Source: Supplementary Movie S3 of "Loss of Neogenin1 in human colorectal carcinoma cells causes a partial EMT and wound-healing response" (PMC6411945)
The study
The authors use siRNA to knock down Neogenin1 (NEO1), a receptor already known to localise to adherens junctions, in the human colorectal cancer cell line Caco-2. They compare these cells with control-siRNA cells for junctions, cytoskeleton, gene expression and cell movement.

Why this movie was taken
It is the control for the live imaging of epithelial islands (groups of Caco-2 cells on a culture dish). The cells were transfected with control siRNA, so NEO1 was not targeted; a companion movie shows Neo1-siRNA islands. It is a single greyscale panel that looks like transmitted light, although the paper does not name the imaging mode. No fluorescent marker is described; cell outlines, organelles and other visible features are seen by contrast alone. One image every 15 s for 30 min (121 frames); the printed clock runs from 00:00 to 30:00 (min:s). No scale bar is shown, and the exact time after transfection is not stated for this movie.

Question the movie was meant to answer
How much, and in what way, do cells inside and at the edges of a control epithelial island move over 30 minutes?

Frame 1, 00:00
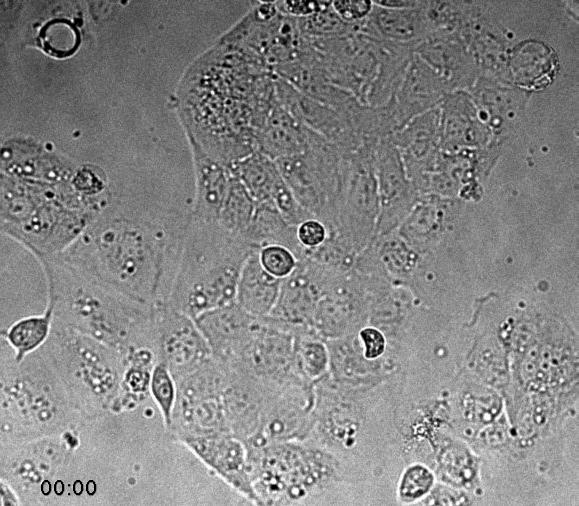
Caco-2 cells are colorectal cancer cells that keep an epithelial habit. They spread on the dish and join neighbours through adherens junctions, where E-cadherin, tied by catenins to actin, lets each cell pull on the next. Inside an island, those contacts limit how far a cell can travel; at the margin, a cell has a free side where actin polymerisation can push out a lamellipodium. NEO1 is known to sit at these junctions, and here it is left untargeted, so this island sets the baseline for movement with the receptor present.

The island is already spread and cohesive. Interior cells lie flat against one another, their contacts showing as thin bright lines, with granules and vesicles, some perhaps lipid droplets, clustered around many nuclei. Its margins differ: the upper-left edge runs in smooth arcs, probably held taut by cortical actomyosin, whereas cells facing the gap to the right thin into faint, irregular skirts that could be lamellae. Several compact, refractile cells sit on or among the sheet; they may be loosely attached, dividing or dying, and the dense crescent-shaped one near the right margin looks most like a dying cell. Slender, tapered cells lie to the left, one with a long process. A single frame cannot show which edges are advancing or whether junctions are shifting.

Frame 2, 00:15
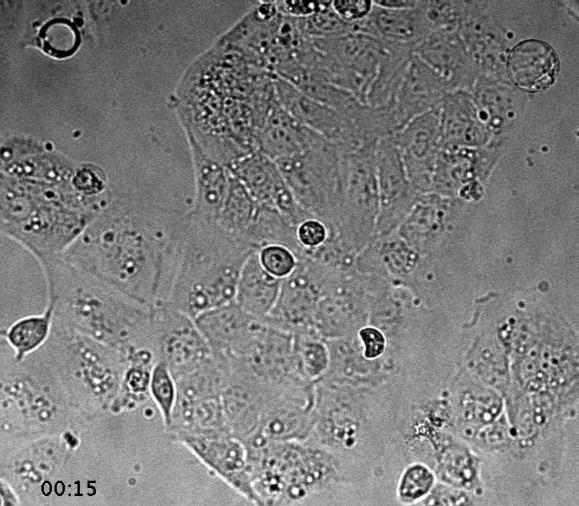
The island's cells stay where they were: over 15 s the contact lines between interior cells keep their positions, and the smooth upper-left margin holds its arcs. That is too short a time for cells to exchange neighbours, and it fits junctions and cortical tension being in balance, though so brief a step cannot test it.

What does change is small and peripheral. Beside the gap, the wavy fold near the edge of the right-hand cell group breaks from a nearly continuous line into two pieces, as would happen if an actin-rich ruffle were being remodelled; the edge itself has not clearly advanced. The ragged, refractile cluster below it also rearranges, with a faint curved border now visible underneath. This could be a blebbing or dying cell, or an active membrane edge. The large round body at the upper right looks smoother, perhaps through surface change or a slight focus shift. The dense crescent-shaped cell keeps its shape, so its death remains only a guess.

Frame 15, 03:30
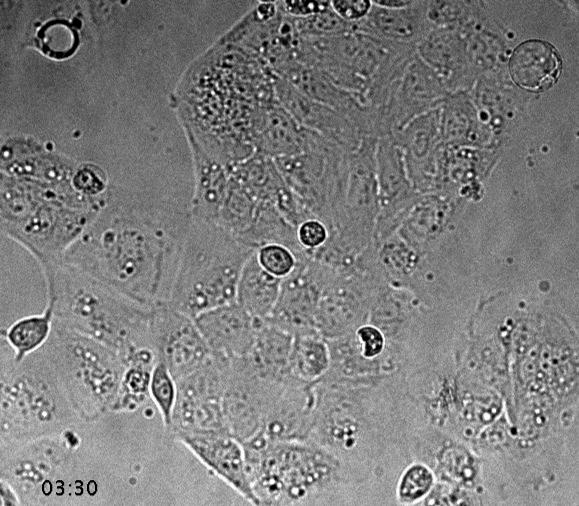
The island stays in mechanical balance for three more minutes: interior cells keep their neighbours and the taut upper-left margin holds its arcs. Some contact lines look softer, but a slight focus drift could explain that, so I would not call it junction remodelling.

Activity remains at free edges. In the right-hand cell group, the wavy fold facing the gap persists for about two minutes, then fades, leaving a fainter, smoother border. This fits a ruffle flattening as its actin network disassembles, without clear net advance. Beneath the crescent-shaped cell, a thin line near the island margin sharpens, perhaps a new small ruffle or fold. The crescent cell itself barely changes apart from a slightly more irregular concave side.

The ragged cluster now looks less like a blebbing cell or active edge: it changes from star-like to round and spiky to streaked while drifting toward neighbouring cells, more like a loose aggregate tumbling than cell crawling.

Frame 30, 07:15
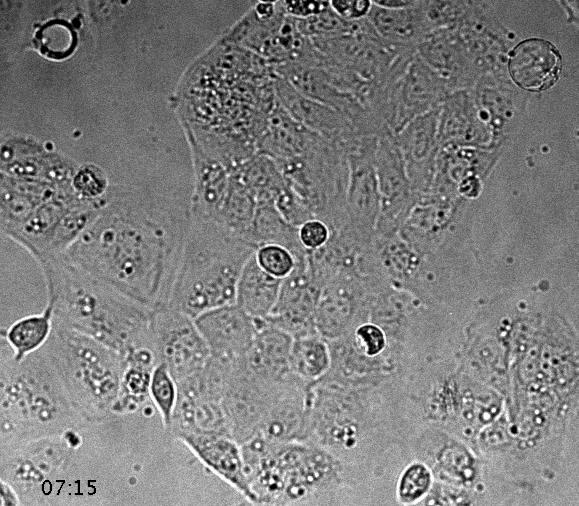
The spread cells still act as one cohesive sheet: after seven minutes, interior cells keep the same neighbours and the upper-left margin holds its arcs. Some contacts in the lower island sharpen while others higher up soften, more likely a small focus or tilt difference than coordinated junction remodelling.

The right-hand group's free edge stays active. From about 04:15 the faded fold returns as oblique lines lying closer to the cell body, holds for a little over a minute, then breaks into fragments and is nearly gone by 07:15. Backward-moving ruffles that collapse would look like this; no net advance is visible.

The crescent-shaped cell holds its smooth concavity until about 06:00, then within half a minute shows a bright, jagged inner face and looks rounder by 07:15. Blebbing could do this, but so could a loosely held cell turning to show another side. At the island's right edge, a beaded cluster becomes a compact dark body, perhaps by contraction of cell fragments or simple reorientation.

The ragged cluster has stopped drifting and stays beside the right-hand cells, perhaps loosely tethered.

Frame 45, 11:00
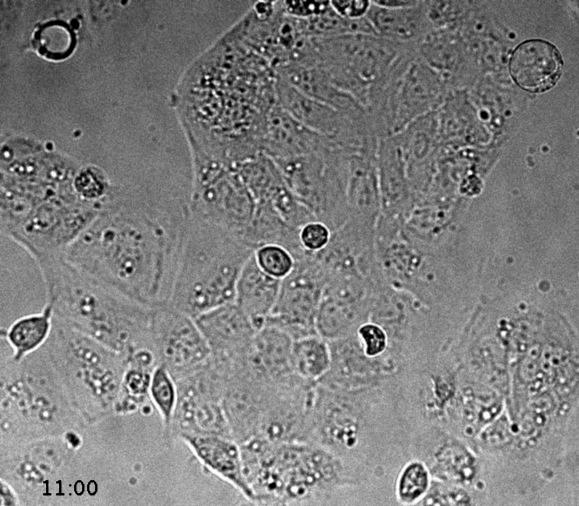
Junctions still hold the island's interior neighbours together, but its margins are beginning to move. The upper arcs of the upper-left margin are fixed, while the lower end, where it meets the spread cell to its left, creeps outward by about a tenth of a rounded cell's width. Across that pocket, the rounded granular cell of the left-hand group shifts toward the island by a similar amount.

Two lower marginal cells also lose spread shape. The angular cell draws in its upper corner, so its long straight edge is now slightly bent, and the tapered cell beside it shortens its lower tail. Adhesions releasing under cortical tension would explain both, though tension is not seen directly.

The right-hand group becomes active again: from about 09:45, faint oblique folds emerge on its side facing the gap and are clear by 11:00, probably renewed actin-driven ruffling of a thin lamella, without clear advance.

The crescent-shaped cell regains a smoother concavity, and the compact body at the island's right edge looks granular again. Such reversals favour loosely held bodies turning over blebbing or contraction. The ragged cluster rocks in place.

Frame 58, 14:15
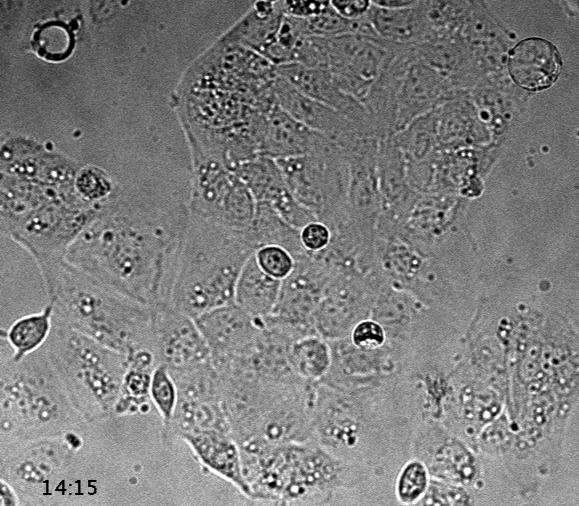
The island's junctions keep interior neighbours in place while slow shape changes continue at its margins. The angular lower cell draws in both ends of its free edge, leaving it visibly bent, and the tapered neighbour's tail is shorter again; both suggest contractile cells losing grip at their tips. The lower end of the upper-left margin keeps edging outward, although the arcs above it stay fixed.

The crescent-shaped cell on top of the island turns. Its notch faces the island interior until about 12:00, swings by roughly a quarter turn by 13:15, partly swings back by 13:45, then reaches the swung position again by 14:15. Its dense part turns as one unit without travelling far, so it is probably rocking on a weak attachment under fluid motion, which further weakens the blebbing reading. At its roundest it has a nearly complete outline, so the "crescent" may be dense contents pushed aside by a clear vacuole or blister. That would suit a dying cell, but does not prove it.

The ragged cluster changes shape without leaving. The right-hand group's oblique folds persist past 13:00, then fade with no clear advance, another short-lived ruffle.

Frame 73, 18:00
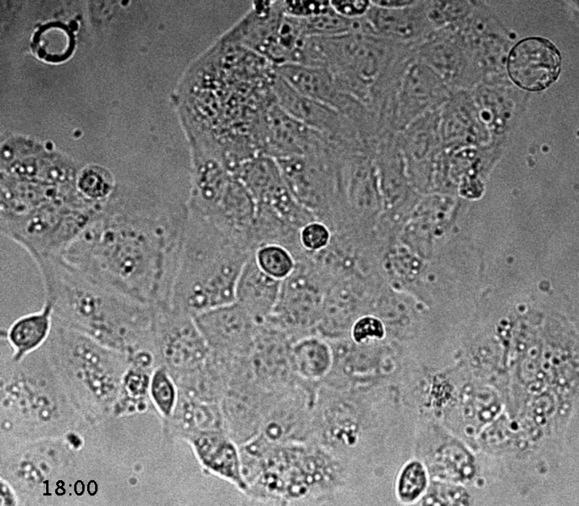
The island's interior neighbours stay together, while the pocket between its upper-left margin and the left-hand group slowly narrows. The upper arcs are fixed, but the lower end of the margin has now moved outward by nearly a fifth of a rounded cell's width, and the rounded granular cell opposite has moved toward it by a similar amount. That cell also gains a clearer pale rim on its pocket side, perhaps a swelling bleb or a turn.

At the lower margin, the angular cell keeps rounding: its upper corner has drawn in and the middle of its free edge begins to bulge, as expected when cortical contraction outweighs adhesion at the tips. The tapered neighbour has lost most of its lower tail.

In the right-hand group, a bright seam between granule-rich areas is clear until about 15:30, then fades while the granules keep their arrangement. A ridge may have flattened, or the focal plane moved. Near 18:00 a short dark fold appears in the gap near the ragged cluster, possibly a ruffle or a fragment.

The crescent-shaped cell only tilts slightly, and the ragged cluster becomes compact in place.

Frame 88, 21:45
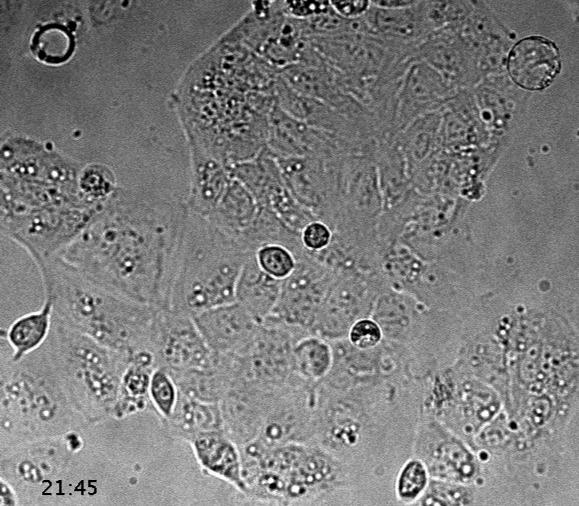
The spread cells remain joined: interior neighbours hold, and contacts around the crescent-shaped cell grow clearer without moving, so focus explains this better than remodelling. The lower end of the upper-left margin and the rounded granular cell facing it draw slightly closer, and that cell's pale rim keeps expanding into the pocket, as a swelling bleb would. At the lower margin the angular cell's free edge bulges further while its corners taper to short strands, so rounding is continuing.

The crescent-shaped cell turns again. Its notch still faces away from the island interior at 18:30, tilts by 19:15, and gives way to a complete round outline by about 20:00. The cell then stays round, with bright granular contents filling the former gap. This strengthens the reading of dense contents packed to one side of a rounded, weakly attached cell; vacuole or blister remains a guess, as does death.

A small dark particle enters near the lower right-hand cells around 20:00, drifts inward, and stops at a cell's edge by about 21:15. Such passive transport suggests fluid motion, which could also rock the loose bodies. The short fold in the gap persists, without clear edge advance there.

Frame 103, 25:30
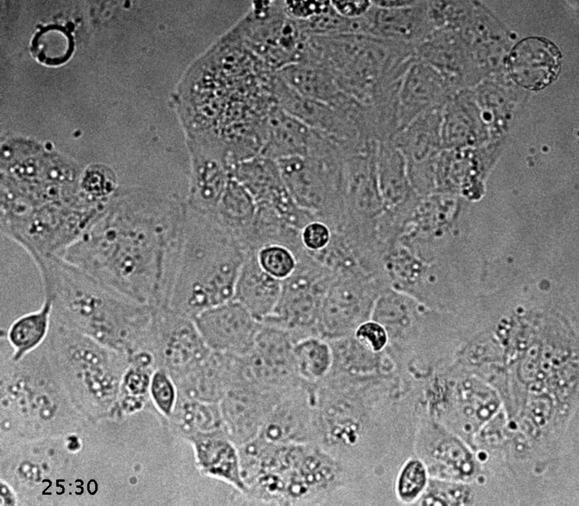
The sheet's junctions keep interior geometry: no neighbours exchange. Contacts look crisp from the upper island to the cells around the crescent-shaped one, outlining a cobblestone-like mosaic in the same places, so better focus, perhaps with small height changes, is likelier than junctions forming or tightening.

The margins continue to change. The angular lower cell is now clearly convex, its free edge pushed out in the middle between two narrow corner strands, which fits cortical contraction with the tips still anchored. The pocket between the upper-left margin and the left-hand group narrows a little more as the granular cell's pale rim extends.

The crescent-shaped cell stays round until about 24:15 while its bright granular region shifts toward the island interior; by 25:00 a notch is appearing, and by 25:30 it is deep and faces inward. Return of the crescent supports a rotating body with lopsided contents, though not whether it is alive.

In the gap, a second thin fold appears beside the ragged cluster near 22:45 and becomes curved by 25:30. The cluster changes shape without leaving, and the particle near the lower right-hand cells stays where it stopped.

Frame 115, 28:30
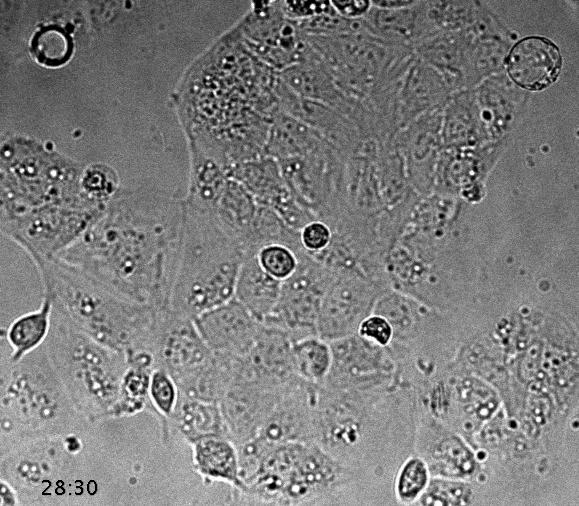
The island's interior neighbours remain in place while its angular lower cell goes through the fastest part of its rounding. Between 25:30 and 28:30 the middle of its free edge pushes out about as far as it had in all the time before, and small bumps appear on that edge; the corners stay joined to thin strands. Contraction of the cortex after adhesions let go would do this, and the bumps may be small blebs. In HeLa cells, partial loss of adhesion triggers rounding that depends on Rho kinase and leaves retraction fibres, much as mitotic entry does [PMC10165398], so shape alone cannot separate these causes. The neighbours stay put.

In the gap between the island and the right-hand group, the short curved folds seen earlier change shape and persist, while the thin line and loop beneath the crescent-shaped cell fade. These may be small ruffles of a thin lamella, but fragments could look similar and no edge clearly advances.

The crescent-shaped cell shows only small tilts, its notch rocking between inward and downward. The ragged cluster becomes a narrower stack of streaks in place, as a tethered body would. Softer upper contacts again suggest focus.

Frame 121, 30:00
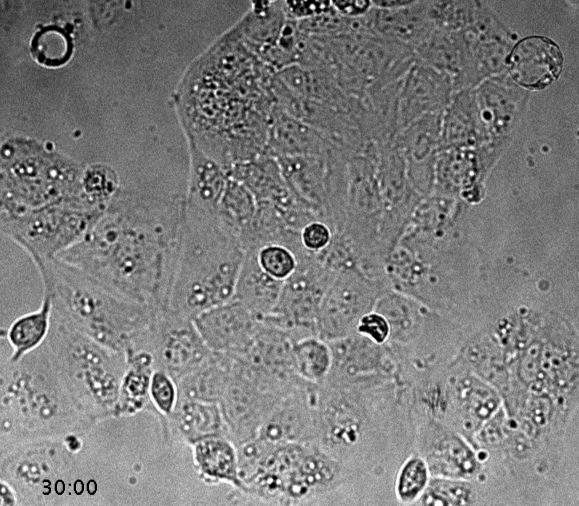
The control island ends with its interior cells keeping their neighbours, but its margin is not wholly fixed. The upper arcs of the upper-left margin have not moved; its lower end lies about a quarter of a rounded cell's width further out than at the start, and the granular cell opposite has come toward it, so the pocket between them is roughly a fifth narrower. Adhesion balanced by actomyosin tension would hold the interior. In Caco-2 cells loss of NEO1 lowers junctional tension [PMC4821876], but movement in this control cannot show that role.

In the right-hand gap, the short curved folds weaken after about 29:00 and leave small remnants, while faint arcs seen on the facing side of the right-hand group also fade by 30:00. Brief actin ruffles without net advance would fit, although debris could explain the former.

The angular cell at the lower margin stops bulging, with small bumps still on its surface and thin strands at its corners; there is no sign yet of division.

The crescent-shaped cell tilts slightly, and the ragged cluster goes from streaked to granular and back without leaving. Both remain passive-looking and should not be counted as epithelial migration.

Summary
Caco-2 cells in an island hold one another through junctions coupled to contractile actin, while free edges can extend or retract. In this control island, identifiable interior cells kept their neighbours and the upper arcs of the upper-left margin kept their place from 00:00 to 30:00. Contacts sharpened and softened without clear displacement, so focus is the likeliest cause.

Activity was mainly peripheral. In the right-hand group, a wavy fold present at 00:00 faded, returned near 04:15 and was nearly gone by 07:15; others came and went around 11:00 and near the end, probably short-lived actin ruffles. Short folds also appeared in the gap from about 18:00.

The main net changes were at margins. The angular lower cell first drew in its corners (visible by 11:00, bent edge by 14:15), then bulged along its free edge from about 18:00, fastest between 25:30 and 28:30. This is gradual rounding, probably driven by contractility as adhesions released. On the other side, the lower end of the upper-left margin crept outward and the rounded granular cell opposite moved toward it, narrowing the pocket between them by about a fifth. The crescent-shaped cell turned in place and the ragged cluster rocked after an early drift; neither appeared to migrate.

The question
Largely answered for this field. Interior cells move very little: positions and neighbours are preserved across 00:00, 14:15 and 30:00. Most edges stay near their starting places, with transient folds and no clear advance into the right-hand gap. The exceptions are slow and local: rounding of one lower marginal cell, shortening of its tapered neighbour, and partial narrowing of the left-hand pocket. Movement is therefore mostly local edge and shape change, apart from passive-looking motion of loose bodies.

In the companion NEO1-knockdown movie, about a third of textured regions shifted by more than an eighth of a rounded cell's width (as measured on this movie's rounded granular cell), against a fifth here. That direction fits weaker restraint, but it is one field each, the measure includes loose bodies, and a marginal cell rounds there too, so rounding is not special to either condition. Faint lamellae, shifting focus and the missing scale bar prevent speeds in micrometres.

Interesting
1. The angular marginal cell rounds while thin strands remain at its corners, and the nearby tapered cell loses about a fifth of its length, mostly between 07:15 and 18:00. Adhesion loss, contractility or early mitotic rounding could explain the first; loss of adhesion alone can drive very similar rounding in HeLa cells [PMC10165398]. I am confident of the shape changes, not the cause. Longer imaging with paxillin, myosin and chromatin reporters would separate these.

2. The crescent-shaped cell alternates between notched and round outlines. A rotating, weakly attached cell with lopsided contents fits well (moderate confidence); whether it is dying is unknown. Three-dimensional imaging with annexin V, a membrane-impermeant DNA dye and a caspase reporter would test this, while stopping fluid motion would test passive turning.

3. The upper-left margin forms smooth arcs meeting at a stable point, suggesting a contractile actin cable anchored at an adhesion, yet its lower end drifts outward where it meets a spread neighbour. The geometry and the drift are clear, but the cable, and whether that neighbour pulls on the margin, are guesses. Actin, myosin and paxillin imaging, followed by laser cutting and recoil measurement, would test them.

